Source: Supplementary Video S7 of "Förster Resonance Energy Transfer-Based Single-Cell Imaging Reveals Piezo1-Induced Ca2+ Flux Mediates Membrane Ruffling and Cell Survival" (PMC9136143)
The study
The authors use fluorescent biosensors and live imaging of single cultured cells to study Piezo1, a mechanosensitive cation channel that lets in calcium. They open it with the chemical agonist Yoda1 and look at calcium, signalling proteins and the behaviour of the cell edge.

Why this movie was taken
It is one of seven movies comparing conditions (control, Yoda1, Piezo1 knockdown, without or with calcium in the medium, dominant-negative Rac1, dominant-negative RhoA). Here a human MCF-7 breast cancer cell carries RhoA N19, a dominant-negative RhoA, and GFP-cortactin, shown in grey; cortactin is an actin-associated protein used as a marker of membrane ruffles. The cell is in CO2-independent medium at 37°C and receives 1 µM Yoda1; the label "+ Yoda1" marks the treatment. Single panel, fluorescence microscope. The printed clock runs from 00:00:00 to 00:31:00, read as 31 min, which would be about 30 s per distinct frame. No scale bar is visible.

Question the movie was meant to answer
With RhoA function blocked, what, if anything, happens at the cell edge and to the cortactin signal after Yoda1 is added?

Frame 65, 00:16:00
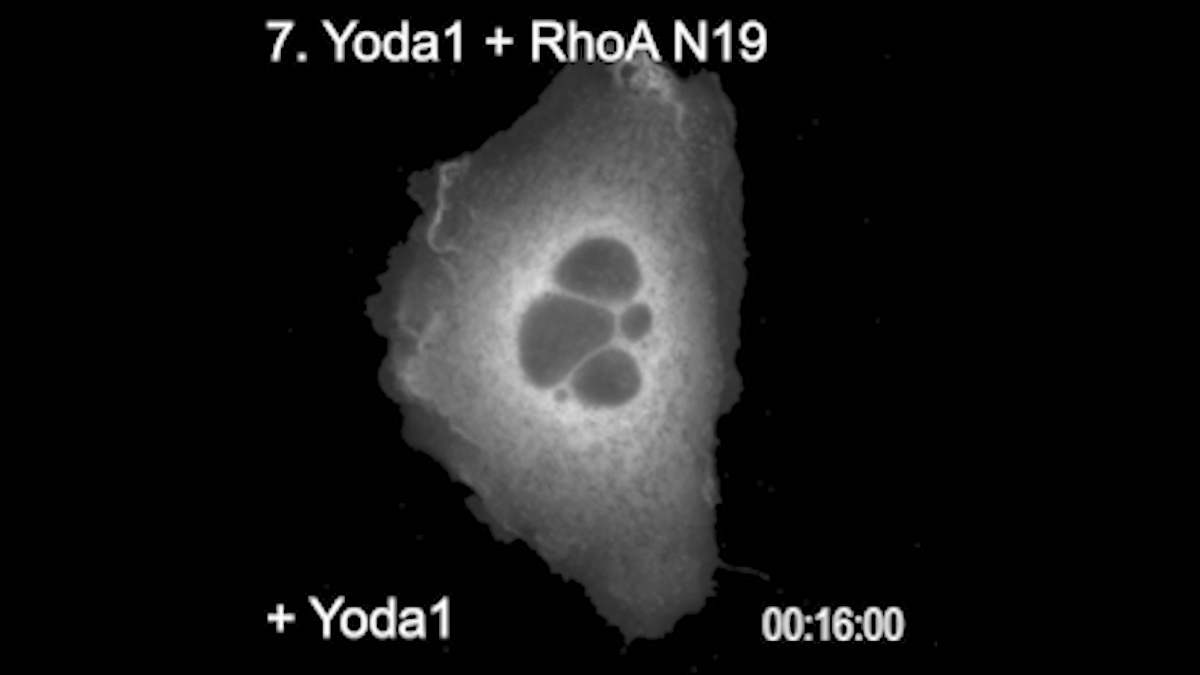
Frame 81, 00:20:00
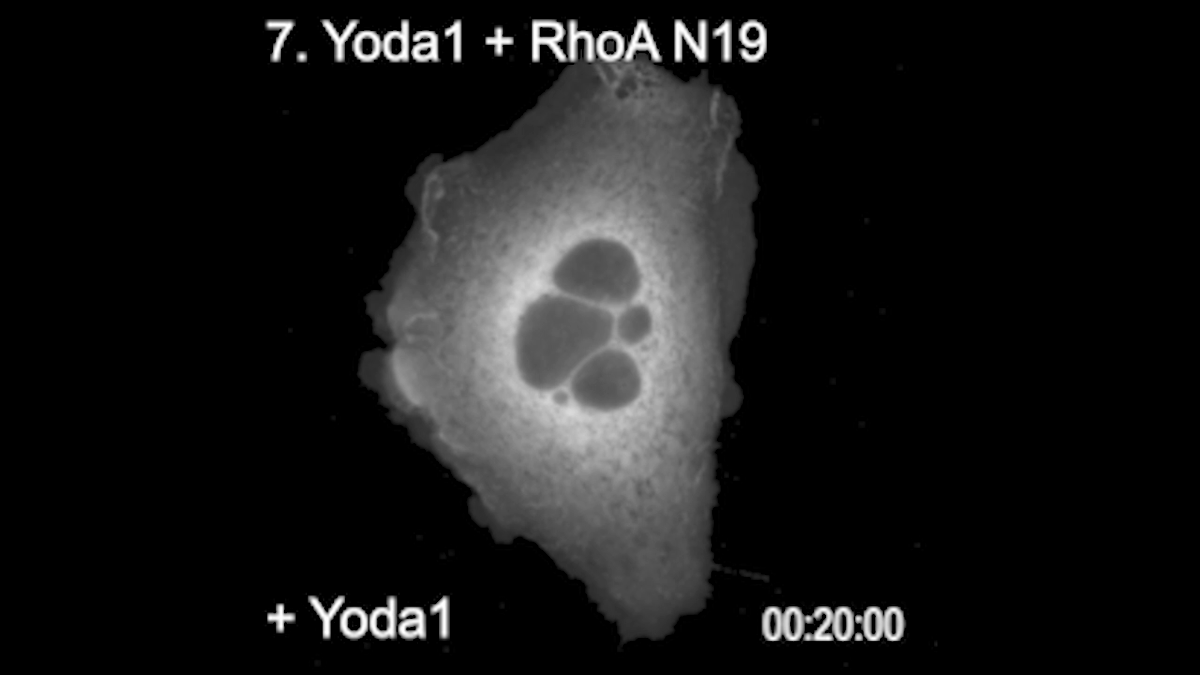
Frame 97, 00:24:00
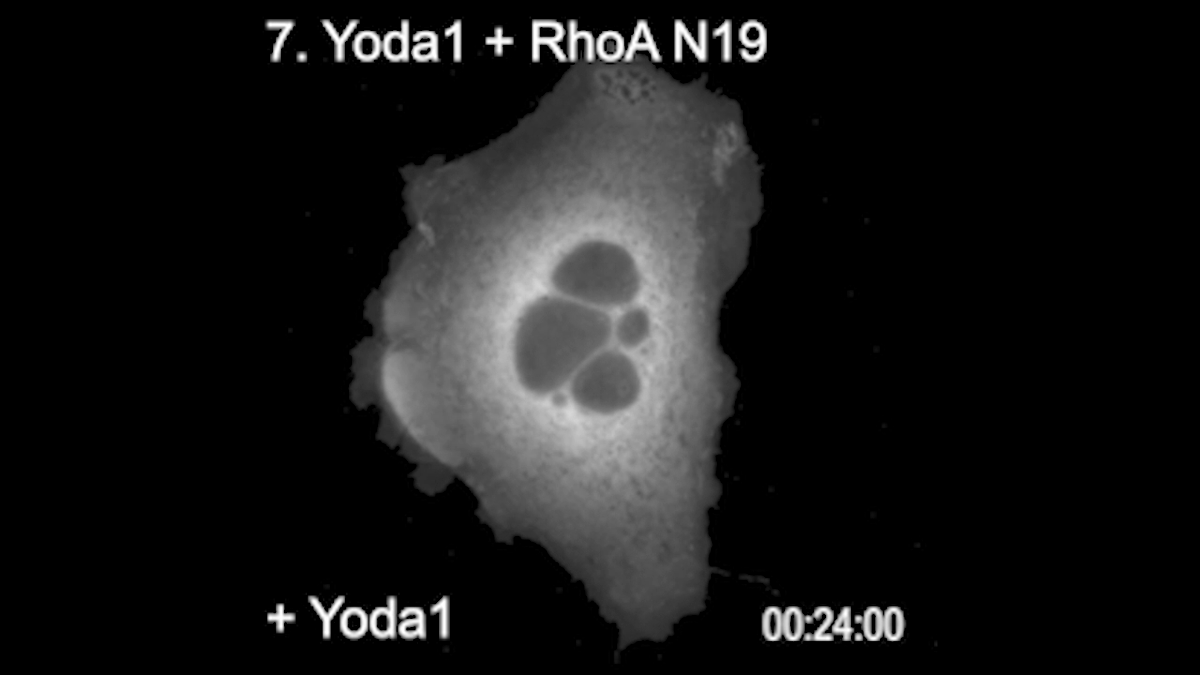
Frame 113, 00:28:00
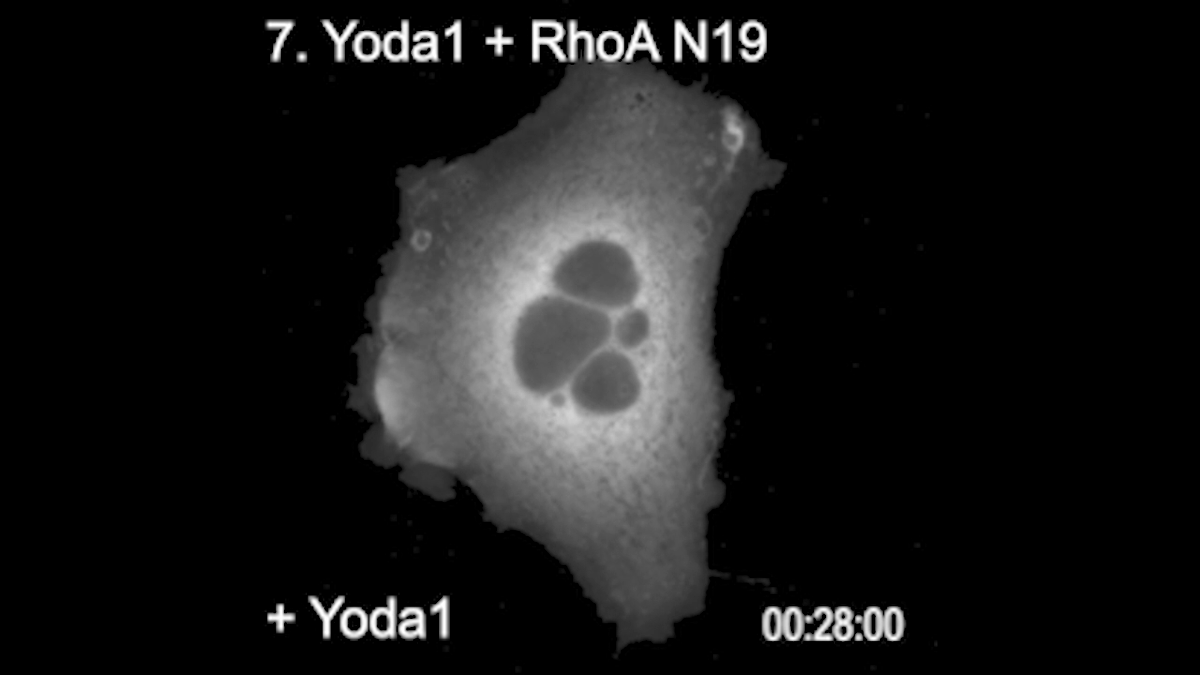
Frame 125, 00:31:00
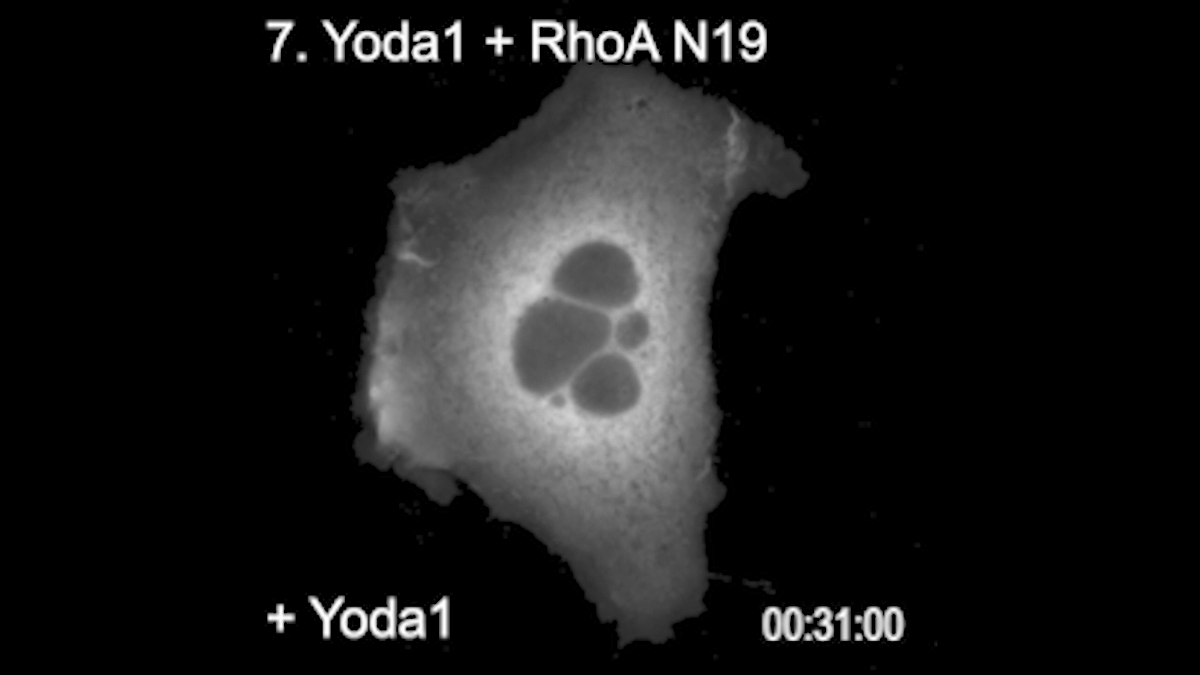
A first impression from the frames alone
A smooth, crisp-edged swelling persists for about 14 minutes. Seen: the crumpled cortactin field becomes a smooth swelling by about 17:00. It has a sharp outer border and a gradual inner fade, lengthens to 24:00, then shortens while staying present to 31:00, with bright foci at its rim at the end. Thin sheets reshape beyond it. Established knowledge: ordinary blebs usually retract within one to two minutes. Inference: it may be thick cytoplasm pushed up behind a lamellipodium, a broad standing ruffle, or a bleb whose retraction is slowed by low RhoA activity.

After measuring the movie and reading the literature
A slow thick front advances behind thin sheets
In one breast cancer cell with blocked RhoA, filmed after the channel opener Yoda1, one flank built a smooth, bright, rounded front that crept outward for 14 minutes behind thin changing sheets, which looks more like slow spreading than a stalled bleb, although its height and cause were not tested.

What cannot be tested comes first. This is one front in one cell, in one wide-field GFP-cortactin channel. There is no height or volume measure and no N19 cell without Yoda1, so thickness, mechanism and dependence on RhoA or Yoda1 are untested.

What is seen is solid. The left flank begins to ruffle a few minutes after the Yoda1 label appears and carries a crumpled cortactin field at about 11-15 min. From about 16:30 this gives way to a smooth, convex band with a sharp outer border and a soft inner fade. It is present to 31:00, with bright spots on its rim at the end. Contrast over the cytoplasm behind it grows from 1.0 to 1.57 on the central line, but only to 1.40 and 1.13 lower down.

The description needs one correction: the swelling does not stand still. Its border creeps outward at 3.1-5.1 px/min on 3 of 3 lines at 3 of 3 thresholds, while 3 of 3 control lines elsewhere show no advance. With the bar of Fig. 8C this is roughly 0.5-0.9 um/min. Before 17 min its speed is uneven. The nucleus and inner cytoplasm move far less. The front first covers an existing sheet, then follows its edge. A weaker front above does the same earlier.

I favour thick cytoplasm filling in behind a lamellipodium (about 58%). Against it, the rim becomes brighter than a simple wedge would, and locally so, which suits a broad cortactin-rich ruffle (about 25%). A pressure-filled lobe slowed by low RhoA is less likely (about 14%): in breast cancer cells blebs expand in about 30 s and retract in about 2 min, and Yoda1 suppresses thrombin-induced blebbing. Stabilised blebs do exist.

By eye, 0 of 5 comparison movies show a similar band (Video 4 unopened). My detectors failed to separate this movie from the others, so absence is not measured.

The paper plots only STICS velocity, with N19 above Rac1 N17 and below Yoda1 alone. Fig. S6 confirms N19 expression in a cell with this outline. Neither the passages read nor those figures show this front. Hybrid lamellipodium-bleb protrusions and pressure-aided protrusion are known, so what remains is one example of a familiar kind of slow, blunt spreading. Confocal height, a volume dye and N19 cells with and without Yoda1 would decide.

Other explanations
1. Broad standing ruffle or cortactin-rich front at the lamella boundary (about 25%). For: it arises where ruffles were, cortactin is the label, rim brightening is local, foci at the end. Against: smooth broad band with inward fade, steady outward motion, no centripetal movement seen; nearby line ruffles change within minutes.
2. Pressure-driven bleb or lobe with retraction slowed by low RhoA (about 14%). For: smooth convex outline between crease points; interior texture stays behind while the margin fills; low Rho would slow myosin-driven retraction (established knowledge). Against: under 1 um/min and no retraction, whereas blebs in breast cancer cells expand within about 30 s and retract in about 2 min, and Yoda1 suppressed thrombin-induced blebbing (PMC9016622); low RhoA should also lower driving pressure (established knowledge). Blebs can be stabilised (PMC3989058), so lifetime alone does not exclude it.
3. Focus, drift, bleaching or display artefact (about 3%). Against: sharpness and brightness steady, coherent over 29 consecutive images, control lines do not move outward.

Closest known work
Nearest opened: PMC3989058 (passages read), review: cells can form blebs and lamellipodia at once, and blebs can be stabilised without much retraction. Same: possible hybrid protrusion. Differs: no Piezo1, Yoda1 or RhoA N19.
PMC9016622 (passages read): Yoda1 in MDA-MB-231 breast cancer cells. Same: Yoda1, breast cancer line, edge behaviour; some cells keep unretracting protrusions after blebbing stops. Differs: thrombin-induced blebs, which Yoda1 suppresses.
PMC4650671 (passages read): AFM estimate that cytosolic pressure helps push lamellipods; no thick moving front.
PMC8042924 (passages read): optogenetic Rac1 gives broad lamellar ruffles; bears on the ruffle rival.
Abstract openings only: PMC9012786, Yoda1 inhibits EGF-induced macropinocytosis and ruffling in A431; PMC11378911, Rho activity absent in protrusions and active in retractions.
Left as new: only one example of a slow, bright, blunt front in a Yoda1-treated N19 cell.

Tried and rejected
Came out against using them: two automatic detectors of persistent edge brightening also flagged thick perinuclear edges in Video 2, an overlapping cell in Video 6 and static margins in Video 1; the first gave smaller persistent patches in this movie than in Videos 2 and 6. They are no evidence of absence elsewhere. Texture tracking jumped at two edge points (in1, in5) and was used only for inner points and the nucleus. Lip length is noisy. The front slope is not clear over 12-20 min on the two lower lines (-0.5 to -2.0 px/min), so the steady-speed claim is limited to 17-31 min. Drift, focus change and bleaching were tested and rejected as the cause.

